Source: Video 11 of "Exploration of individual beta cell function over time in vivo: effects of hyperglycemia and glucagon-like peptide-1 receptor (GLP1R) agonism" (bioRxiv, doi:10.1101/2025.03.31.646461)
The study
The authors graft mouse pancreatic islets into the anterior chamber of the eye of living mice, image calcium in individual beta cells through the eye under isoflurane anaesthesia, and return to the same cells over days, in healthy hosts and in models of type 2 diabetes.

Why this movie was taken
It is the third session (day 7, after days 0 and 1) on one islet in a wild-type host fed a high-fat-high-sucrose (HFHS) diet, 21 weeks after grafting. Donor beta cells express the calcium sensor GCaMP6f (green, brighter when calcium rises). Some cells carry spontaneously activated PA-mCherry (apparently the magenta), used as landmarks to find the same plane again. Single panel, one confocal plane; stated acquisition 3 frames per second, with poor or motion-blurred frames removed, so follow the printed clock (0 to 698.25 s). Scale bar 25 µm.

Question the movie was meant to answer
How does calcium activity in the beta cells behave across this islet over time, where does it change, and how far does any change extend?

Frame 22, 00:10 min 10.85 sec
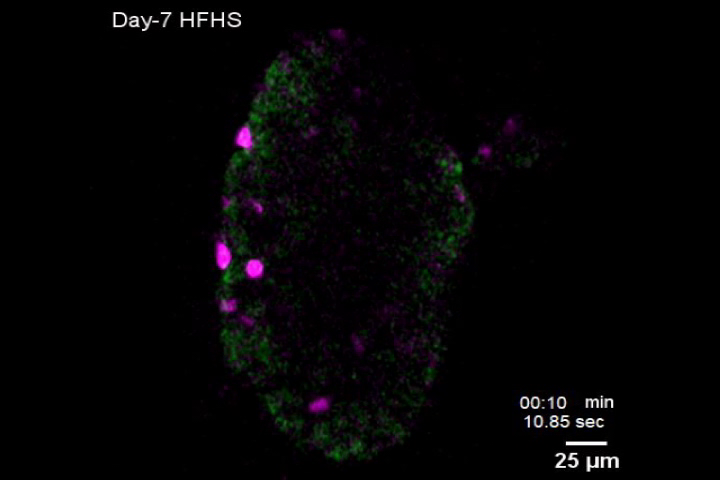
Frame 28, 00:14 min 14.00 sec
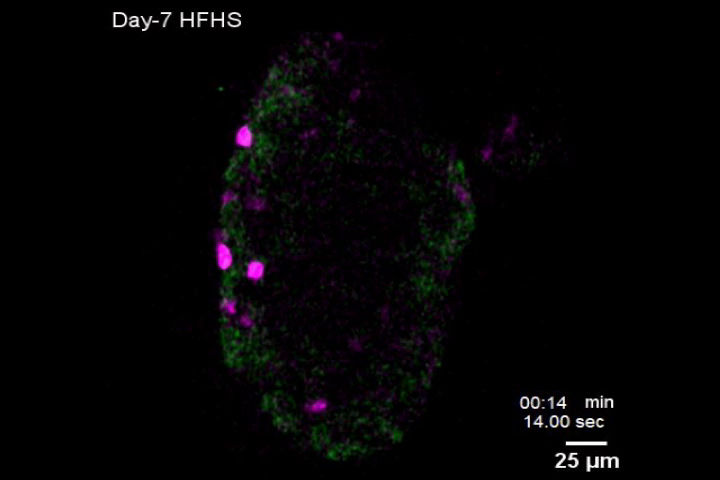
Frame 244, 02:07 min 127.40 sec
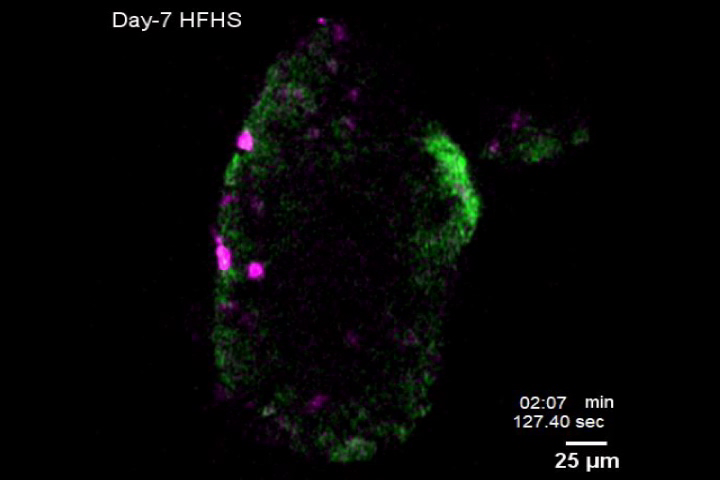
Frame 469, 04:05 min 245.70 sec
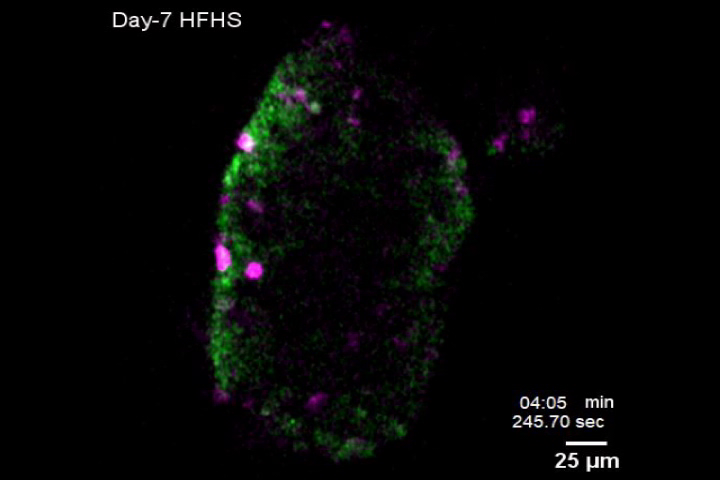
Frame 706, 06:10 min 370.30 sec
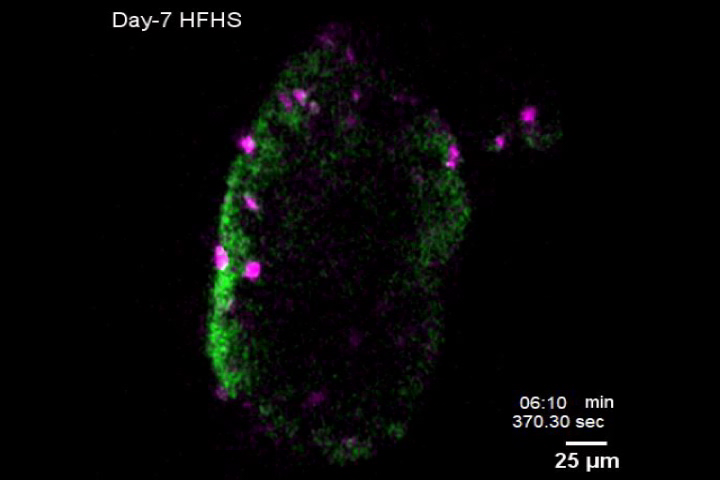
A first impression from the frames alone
The two sides lose synchrony as the rhythm slows, not as it speeds up. Seen: from about 130 to 180 s the flank, shoulder, lobe and lower pole pulse together every 11-12 s. When the cycle lengthens to 15-18 s the lobe falls behind by 3, then 6-7, then 7-8 s, and it does not answer the pulse at 282 s, after an interval of about 22 s. Inference: a path that tires with use should conduct better, not worse, at slow rates, so this argues against simple fatigue as the cause of the first separation. More likely the drive to the two sides fell unequally, exposing different intrinsic rates, or coupling itself dropped. A fall in excitability could do both. The cause, including any HFHS effect, is not visible.

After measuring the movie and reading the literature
Islet lobe skips flank's pulses at any rhythm
In one grafted islet a lobe first pulsed just ahead of the opposite flank, then fell behind and left 14 of 35 flank pulses unanswered, but missed pulses came after intervals as short as answered ones, so a slower rhythm does not explain the loss of synchrony.

The rule fails its direct test. Between 160 and 690 s the lobe answered 21 of 35 flank pulses within 5.5 s and missed 14. The flank interval before answered and missed pulses was the same, 14.5 and 14.1 s. After 290 s lag does not rise with interval (rho -0.23, n=25, p=0.26). Of five companion movies two could be tested and neither shows the rule; chow pulses stay matched 23 to 23 at 21-57 s intervals. A weak signed correlation over all pulses (rho 0.33, p=0.047) is the main result in its favour.

The event that prompted the rule is real. The islet is quiet until about 85 s, then pulses. As flank intervals stretch from 11 to 15-21 s, the lobe passes from 1.6 s ahead to level, then 2.6, 3.0, 6.7 and 7.3 s behind, and misses pulses at 242 and 281 s. But the lobe was leading, not simultaneous, before (6 of 7 pulses), it once fired twice around a single flank pulse, and the slip began while the interval was still 11 s. A focal-plane change overlaps the separation, so that first episode is not clean.

After 160 s, 21 of 29 lobe pulses began within 5.5 s of a flank onset, against 37% expected by chance (p=0.0008). The result holds for windows of 4-8 s but not 2-3 s. Eight of 29 did not follow. A whole-movie phase-locking value stayed just under its null limit. I therefore favour a weak link, with the flank usually leading and the lobe often failing to answer, over the two autonomous pacemakers I first preferred. That is inference: coupling, excitability and free-running periods were not measured.

Fatigue is neither shown nor excluded. Answered pulses do follow longer lobe recovery (12.9 vs 9.1 s), but permuted intervals give a larger difference. The first reader's argument against fatigue falls because synchrony is not worse at slow rates.

The lobe's lower border is sharp in two of four epochs only.

The paper describes this session as abortive, incomplete waves with low connectivity, marks a leader in the lobe and plots frequency by group, without regional timing. Partial waves and moving wave sources are known (PMC11820133; PMC6624746). What is left is a pulse-by-pulse account of one islet in one plane. Any effect of diet is untested here.

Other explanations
Two largely autonomous pacemakers with drifting periods (about 25%; my earlier first choice, lowered by the 21 of 29 count). For: lobe intervals 6-12 s before 160 s, then 14, 16, 20, 18, 29, 37 s; 42 flank vs 37 lobe events; early lead and double pulse. Against: the locking above. Free-running periods cannot be measured without cutting the link.
Depth change sampling other cells as main cause (about 10%): overlaps the first separation; phase distance does not follow plane similarity (rho=-0.18, p=0.32; late rho=0.03), and failures continue later, but no z-stack exists to exclude it.
Use-dependent fatigue or refractoriness as main cause (about 8%): answered flank pulses came after longer lobe recovery (median 12.9 vs 9.1 s), as fatigue predicts, but permuted intervals give a larger gap (8.4 s; one-sided p=0.98), and after 290 s 7.3 vs 8.8 s expected, p=0.79; lag-recovery rho=-0.70 equals the null -0.69. No support; not excluded.
Measurement artefact (<2%): the sides alternate in the same frames.

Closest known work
Nearest opened: PMC11820133 (passages): isolated islets in 3D; peripheral leaders change through wave-axis rotation, substantial in 57% of 25 islets. Same: wave origin moves at the edge. Differs: oscillations of minutes, no pulse-by-pulse count between two fixed regions in the passages read, not in vivo. PMC6624746 (opened, passages): waves do not always share a source or cross the whole syncytium; it cites origin in sub-regions of higher excitability or intrinsic frequency. Same: partial waves and shifting source. Differs: slices and model. PMC5743929 (opened, passages): local and global wave sizes depend on excitability. PMC10803032 (opened, passages): intrinsic dynamics matter more than structural coupling for synchrony. PMC3554663 (opened, passages): regional lags of up to 1-2 s cited as usual. PMC4297961 not available, title only: segregated-to-integrated connectivity with rising glucose; it may already link drive to synchrony. Left as new: only the pulse-by-pulse numbers for this islet.

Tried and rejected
Lag vs interval over the movie (no rule); answered vs unanswered interval (no difference); recovery-time tests (not beyond null, 2 ways); lag vs plane similarity (none); Hilbert phase locking, whole movie 0.27 below the 95% shift null 0.286, a result against locking, which I weight less because 29-37 s lobe silences corrupt phase. Lobe border: at 190-290 s correlation with the lobe falls 0.70 to 0.13 in 12 px (about 7-8 um), clear in 2 of 4 epochs (190-290, 400-610 s), partial at 300-395, absent at 130-185 s; the upper edge is graded. 'Sharply bounded lobe' is therefore dropped as a general claim. First trace run gave no output.

